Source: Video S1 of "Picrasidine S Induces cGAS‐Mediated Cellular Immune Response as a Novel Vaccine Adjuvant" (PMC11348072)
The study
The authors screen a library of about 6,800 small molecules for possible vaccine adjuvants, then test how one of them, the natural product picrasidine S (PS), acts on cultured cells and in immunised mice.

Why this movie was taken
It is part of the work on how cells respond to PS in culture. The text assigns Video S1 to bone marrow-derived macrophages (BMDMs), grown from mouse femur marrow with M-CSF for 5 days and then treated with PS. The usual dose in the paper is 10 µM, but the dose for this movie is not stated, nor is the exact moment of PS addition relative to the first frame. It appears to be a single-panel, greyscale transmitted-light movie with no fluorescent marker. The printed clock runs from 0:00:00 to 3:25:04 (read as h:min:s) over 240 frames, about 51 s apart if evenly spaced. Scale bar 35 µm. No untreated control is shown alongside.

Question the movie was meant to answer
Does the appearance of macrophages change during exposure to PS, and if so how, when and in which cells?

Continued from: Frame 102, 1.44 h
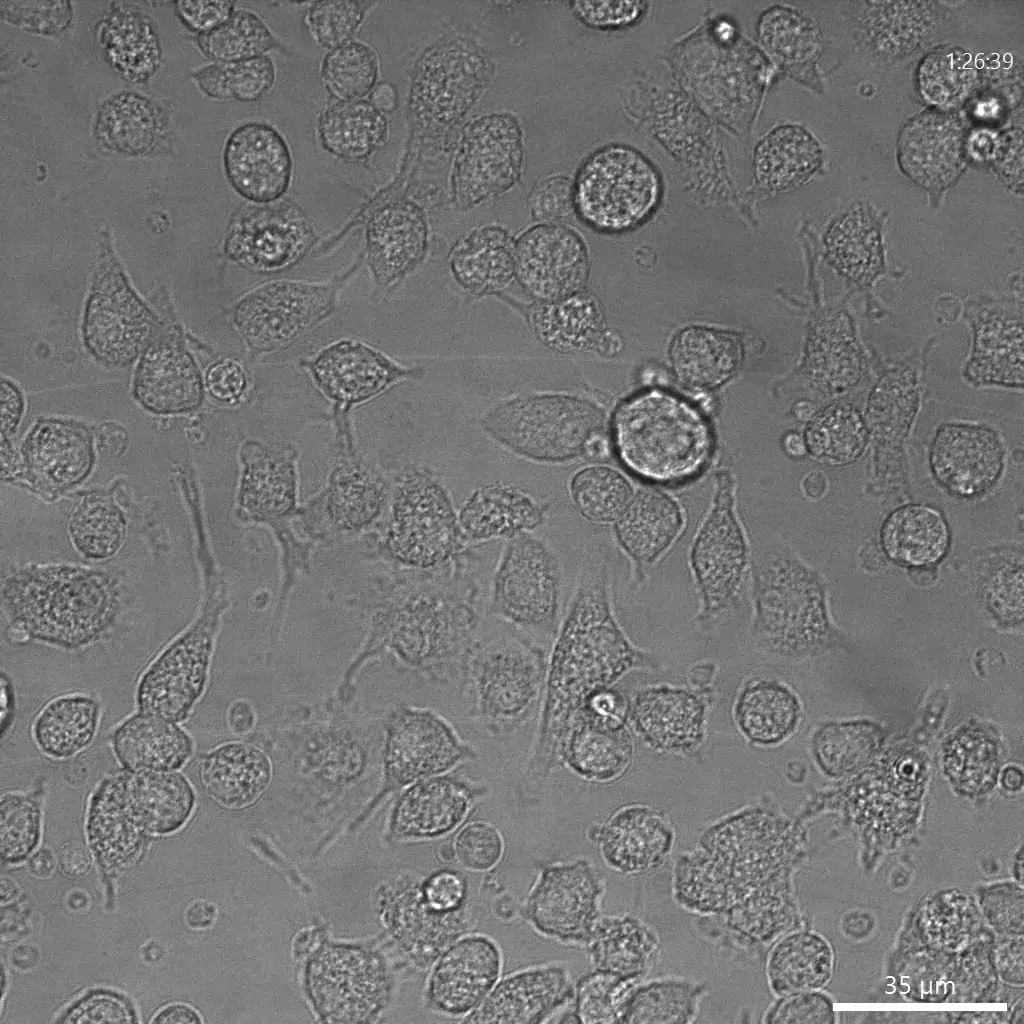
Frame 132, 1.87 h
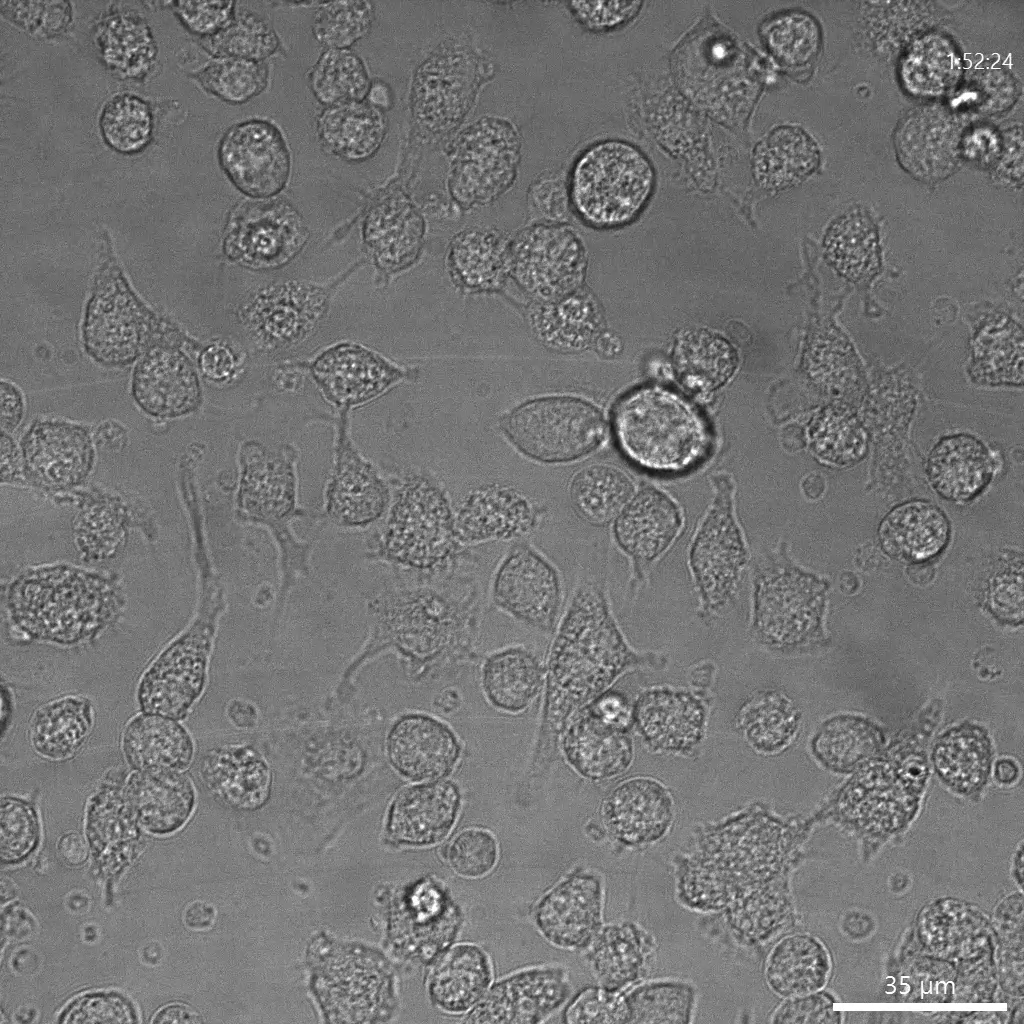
The macrophages are now moving in both directions: some still contract, while others that had already rounded lose their crisp rims. The lower-centre cell with a trailing tail draws it in by about 1.72 h and is a smooth near-sphere by 1.79 h, and a pale patch close by gathers into an outlined round cell. Another, below the spiky spindle cell, sharpens into a teardrop tapering toward it, perhaps because an attachment there still holds. These again look like flattened cells contracting.

Meanwhile several compact cells, including one toward the lower right and the cluster above the giant, turn coarsely granular with scalloped, fainter borders. Renewed ruffling or flattening is likely, but early membrane leakage or a focus change remains possible.

The rod-like piece left on the dish pinches in two by about 1.80 h, and each part shrinks into a small body that stays in place, as expected of a membrane-bound fragment cut off from its cell. Nearby, the small refractile cell lying on a granular cell stretches to about 13 µm at 1.73 h and then compacts, so it is probably alive. The long-process teardrop cell and the giant stay as they were. Sensitivity to picrasidine S, if it is the cause, is clearly uneven.

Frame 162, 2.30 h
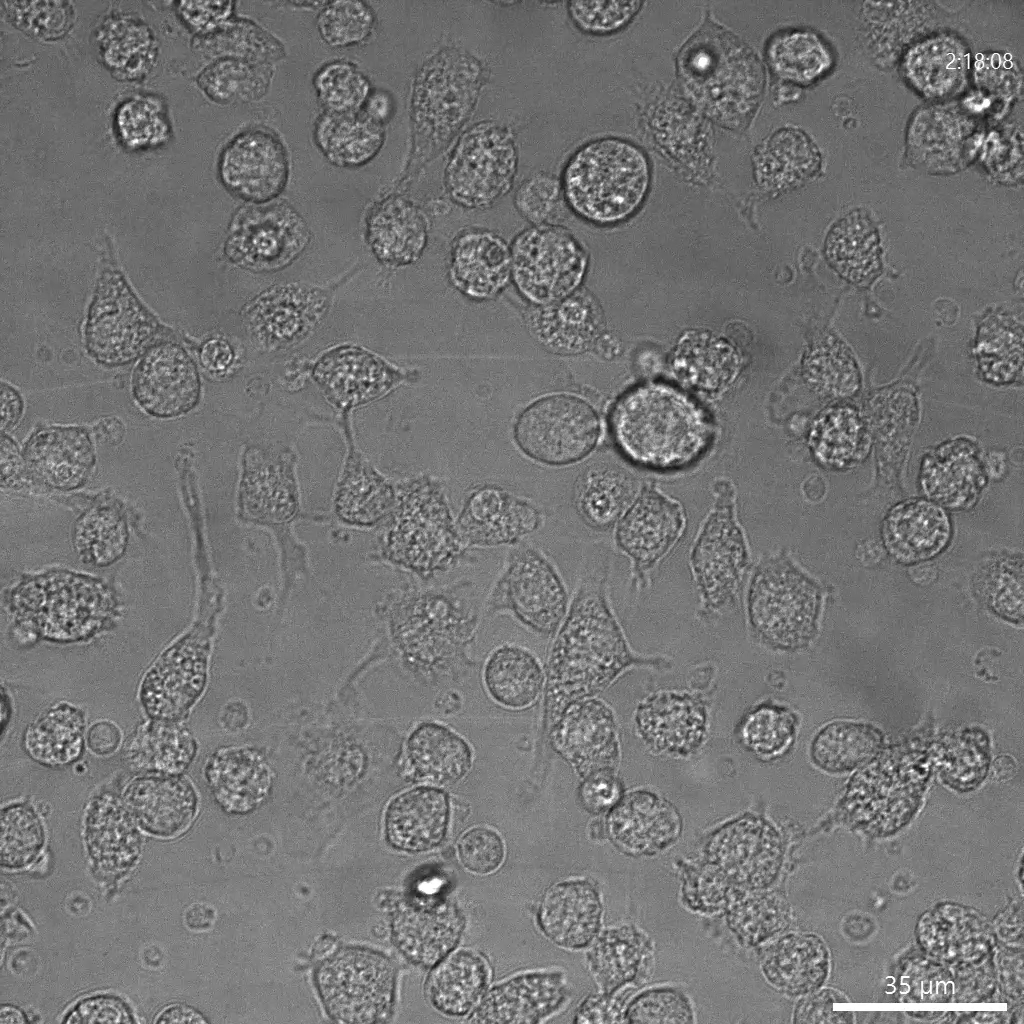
Contraction is still the main trend, and it can reverse. The broad granular sheet toward the lower right draws in and, by 2.30 h, resolves into several outlined cells, so it was a group of overlapping, spread macrophages. The lens-shaped cell against the giant loses its pointed end and becomes oval, and a pale patch on the right gathers into an elongated cell with a process. The pair of compact cells above and beside the giant regains crisp, round borders, so reversible ruffling now fits better than leakage. One of the pair also forms a clear, round vacuole, about 5 µm wide and distinct by 2.27 h, possibly a macropinosome or swollen endosome.

A refractile body about 8 µm wide crosses a rounded cell below centre, from its upper edge to beyond its lower end, over about 16 µm. It was probably riding on the surface, carried by cortical flow or by its own motility, rather than engulfed. A second refractile cell, toward the lower centre, repeatedly stretches and compacts on top of its host without travelling far, which points to its own actin machinery.

A few small cells turn tight and lobed, possibly early apoptosis or just strong contraction. The giant and the teardrop's process persist, so the response to picrasidine S, if it is one, remains uneven.

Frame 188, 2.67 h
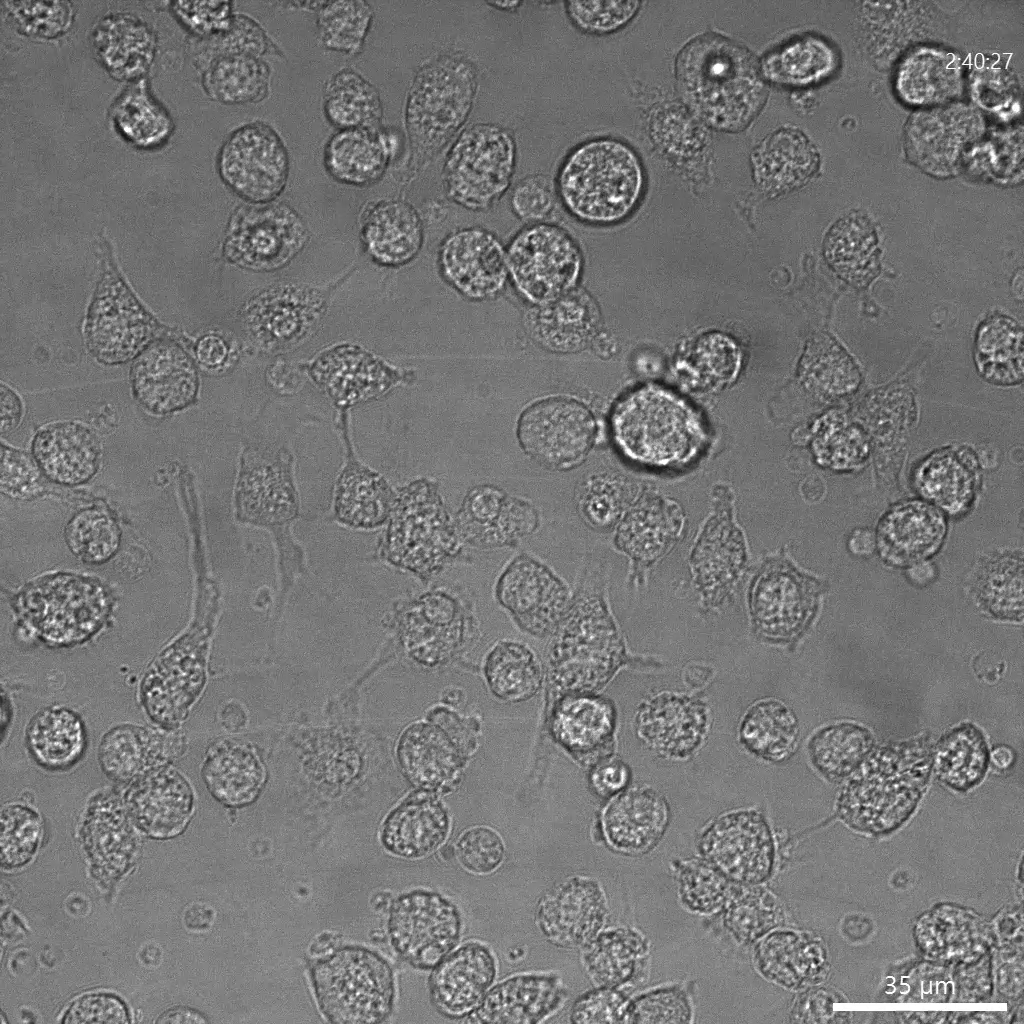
Contraction goes on, but some cells are clearly alive and motile. The bright, refractile body near the lower-centre pair stretches out as it crosses one rounded cell, bridges to the next at about 2.49 h, then loses its brightness and spreads into a scalloped patch at that cell's far edge by 2.67 h. It covers roughly 30 µm between 2.36 and 2.55 h, about 2.5 µm/min. Elongating and then spreading point to a small crawling cell using its own actin machinery, perhaps a residual leukocyte or small macrophage, rather than debris.

Two tight, lobed cells also recover: the one right of centre becomes smoother and larger by 2.43 h, while one near the upper left extends a neck to its neighbour. My suggestion of early apoptosis therefore looks wrong for these.

Elsewhere, a pale central patch gathers around a large round vesicle, and the cell above the small refractile sphere rounds up and brightens. Both fit continuing adhesion loss. The giant and teardrop persist without lysis.

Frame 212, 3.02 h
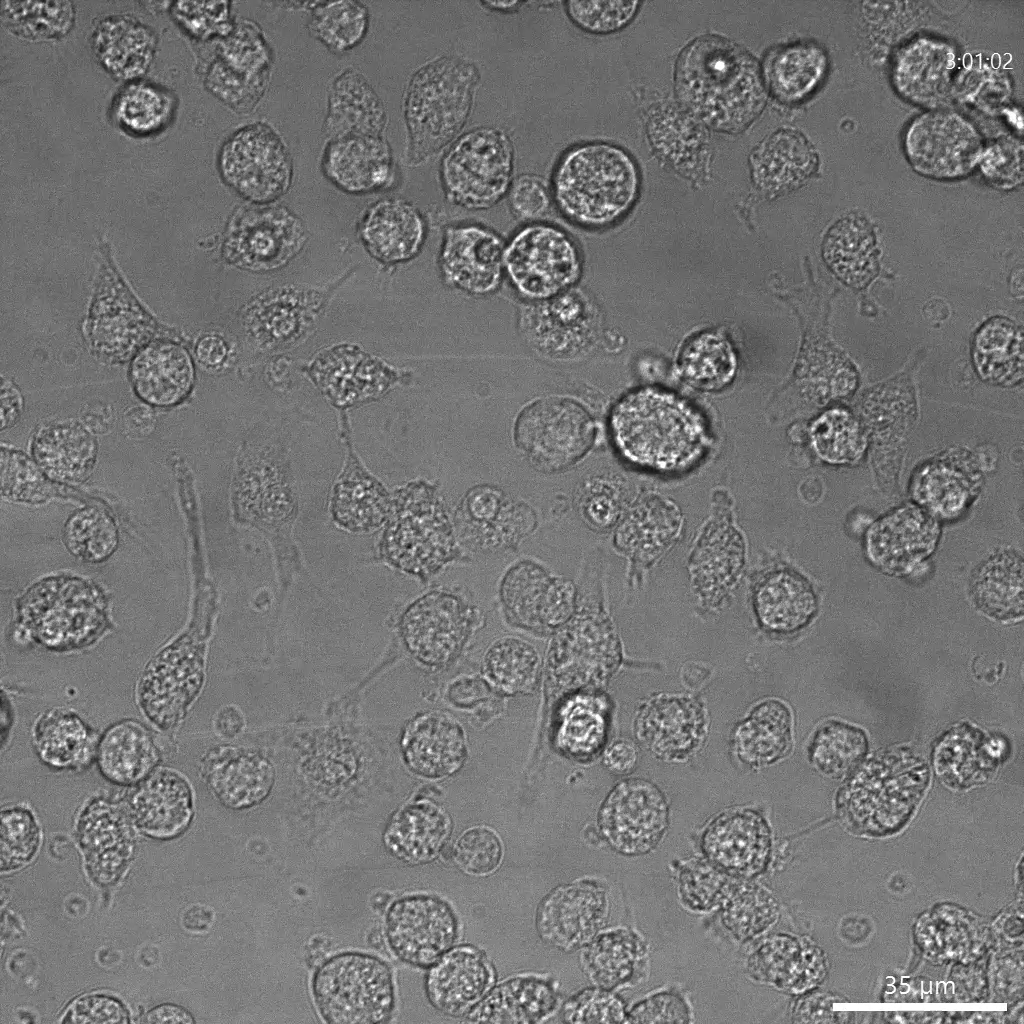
The macrophages still show retraction and renewed protrusion side by side, with little evidence of lysis. The pear-shaped cell on the right keeps a compact body, but its faint process becomes a broader, forked extension from about 2.85 h. It is probably rebuilding protrusions with new actin and adhesions, though a focus shift may add contrast. Its neighbour becomes small and round by 3.02 h, so cells in the same medium are behaving oppositely.

Elsewhere, the upper-left cell withdraws the neck it had extended to its neighbour, an elongated cell near the top loses its trailing tail, and a polygonal cell right of centre rounds up. Toward the lower left, by contrast, a crisp round cell becomes lobed and reaches the cell beside it by about 2.90 h, suggesting active contact-making. The small crawling cell, now flat and pale, leaves the rounded cell it had crossed and reaches the next one by about 2.90 h, which confirms sustained motility.

In the pair above centre, the cell with the large, clear vacuole keeps it while its margin becomes angular; the vacuole could be a macropinosome, though uptake is not shown. The giant and teardrop persist. Picrasidine S may favour retraction, but many cells can evidently still remodel.

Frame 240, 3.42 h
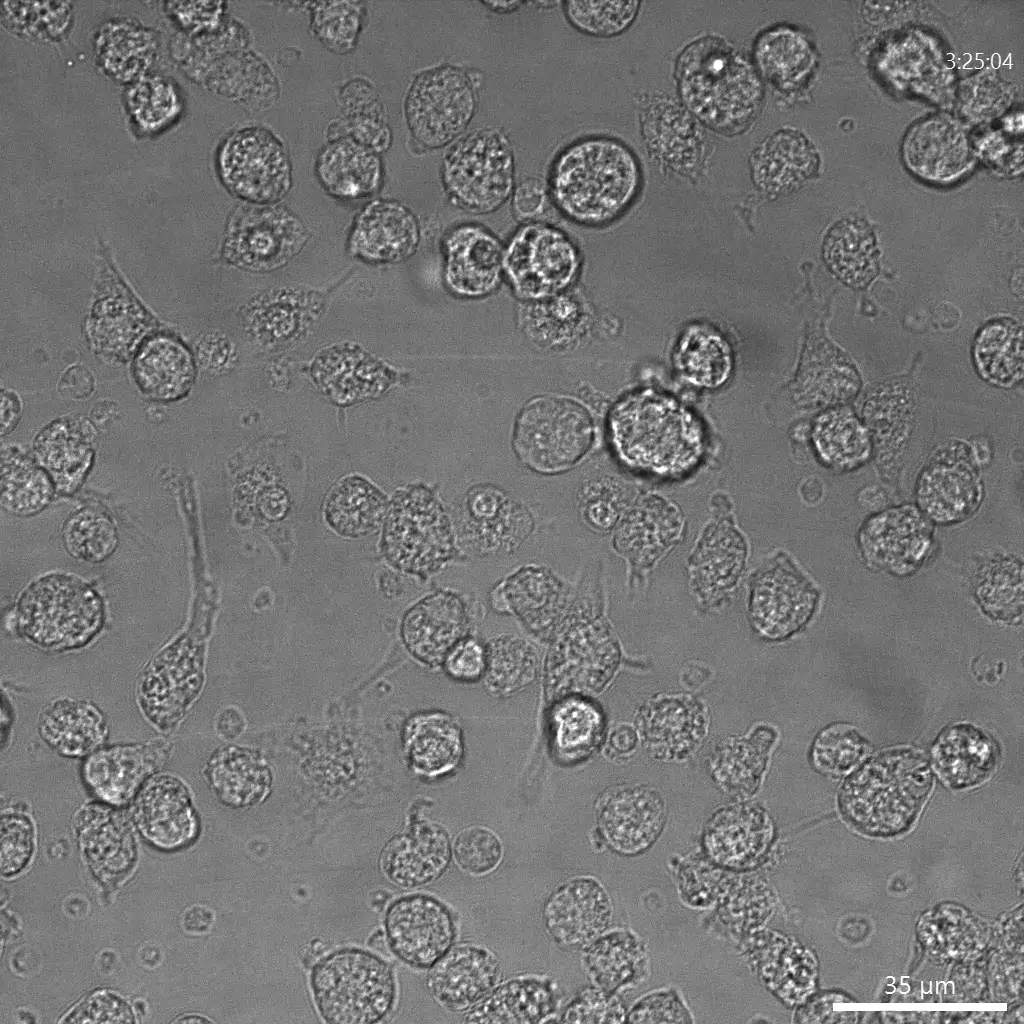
Retraction and remodelling continue to the end, and most macrophages finish rounded or oval, without a visible wave of swelling or rupture. The cell left of centre detaches from its spindle-shaped neighbour between about 3.09 and 3.22 h and rounds up, leaving only a short stub there, as expected when contractility outlasts adhesion. By contrast, a round cell at lower left spreads out again, a polygonal one on the right re-forms corners, and another pushes out a knob. The forked extension thins again, so that protrusion did not last.

The small crawling cell below centre moves from its flat, pale state to lie between two rounded cells, becomes compact and refractile by 3.16 h, elongates at about 3.35 h and compacts again. Such cycles of spreading and rounding suggest amoeboid motility. A pale sheet left of centre gathers its contents into a few large vesicles inside a faint outline; vacuolation or loss of integrity could explain this.

The giant and teardrop persist. Uneven retraction is clear, but without a control its cause, picrasidine S or imaging stress, remains unproven.

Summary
Macrophages hold their spread shape by balancing actin-driven protrusion and adhesion against cortical contractility. Over this movie that balance shifts toward contraction in most cells. At 0.00 h the layer is largely spindle-shaped, polygonal or very flat, with long processes. Retraction is visible by 0.19 h: the giant granular cell rounds, loses roughly 25 µm of its process when the strand breaks in under a minute at 0.19–0.21 h, and is nearly spherical by about 1.07 h. Many cells fade early into borderless granular patches. By 1.02 h several have gathered into outlined cells, so they were probably flattened rather than lysed. By 2.30 h compact cells predominate, and at 3.42 h most are round or oval, often still touching.

The change is uneven and partly reversible. The teardrop cell at the lower left keeps its long process throughout, and other cells respread or extend new contacts late. No wave of swelling or rupture appears, although a few faint or vacuolated cells remain unresolved. Absence of rupture does not prove survival: in pyroptotic mouse macrophages, cell death with arrested movement and swelling can be separated from lysis (PMC5682879).

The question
The movie answers this partly. Macrophage appearance clearly changes: cells lose processes and thin margins, become compact and acquire crisper borders. Comparing 0.00, 0.19, 1.02, 2.30 and 3.42 h shows this best. Onset is within the first 11 minutes, and rounding accumulates over the following hours. Most spread cells take part, but the teardrop cell and some angular or elongated cells resist, and a few respread.

The movie cannot show that picrasidine S is the cause. There is no untreated control, and dose and addition time are unknown, so cooling, light or medium exchange could contribute. The paper's second movie also shows polygonal cells rounding, but its treatment is not known here, so it cannot serve as a control. Nor does this movie report signalling, cytokines, cell identity or membrane permeability.

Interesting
The teardrop cell's process survives while its neighbours retract. Stronger adhesion, lower contractility or a different cell type, such as residual stroma, could explain this. Persistence is certain, its cause unknown. Live F-actin and paxillin reporters, with F4/80 staining afterwards, would test it.

A small refractile cell can be followed from about 1.24 h to the end. It changes shape on one host, covers roughly 30 µm at 2.36–2.55 h across rounded cells, spreads, moves to the next cell and rounds again by 3.16 h. It could be a motile leukocyte using other cells as substrate. I am confident it is alive, less so of its identity. Nuclear labelling with Ly6G and CD11b staining, plus actin inhibition, would help.

Large vesicles appear in one cell of the pair above centre by about 2.27 h and persist, and later in the pale sheet left of centre. Macropinosomes, swollen lysosomes or early injury are possible; confidence in any one is low. Fluorescent dextran, LAMP1 and a permeability dye, with vehicle controls, would separate them.

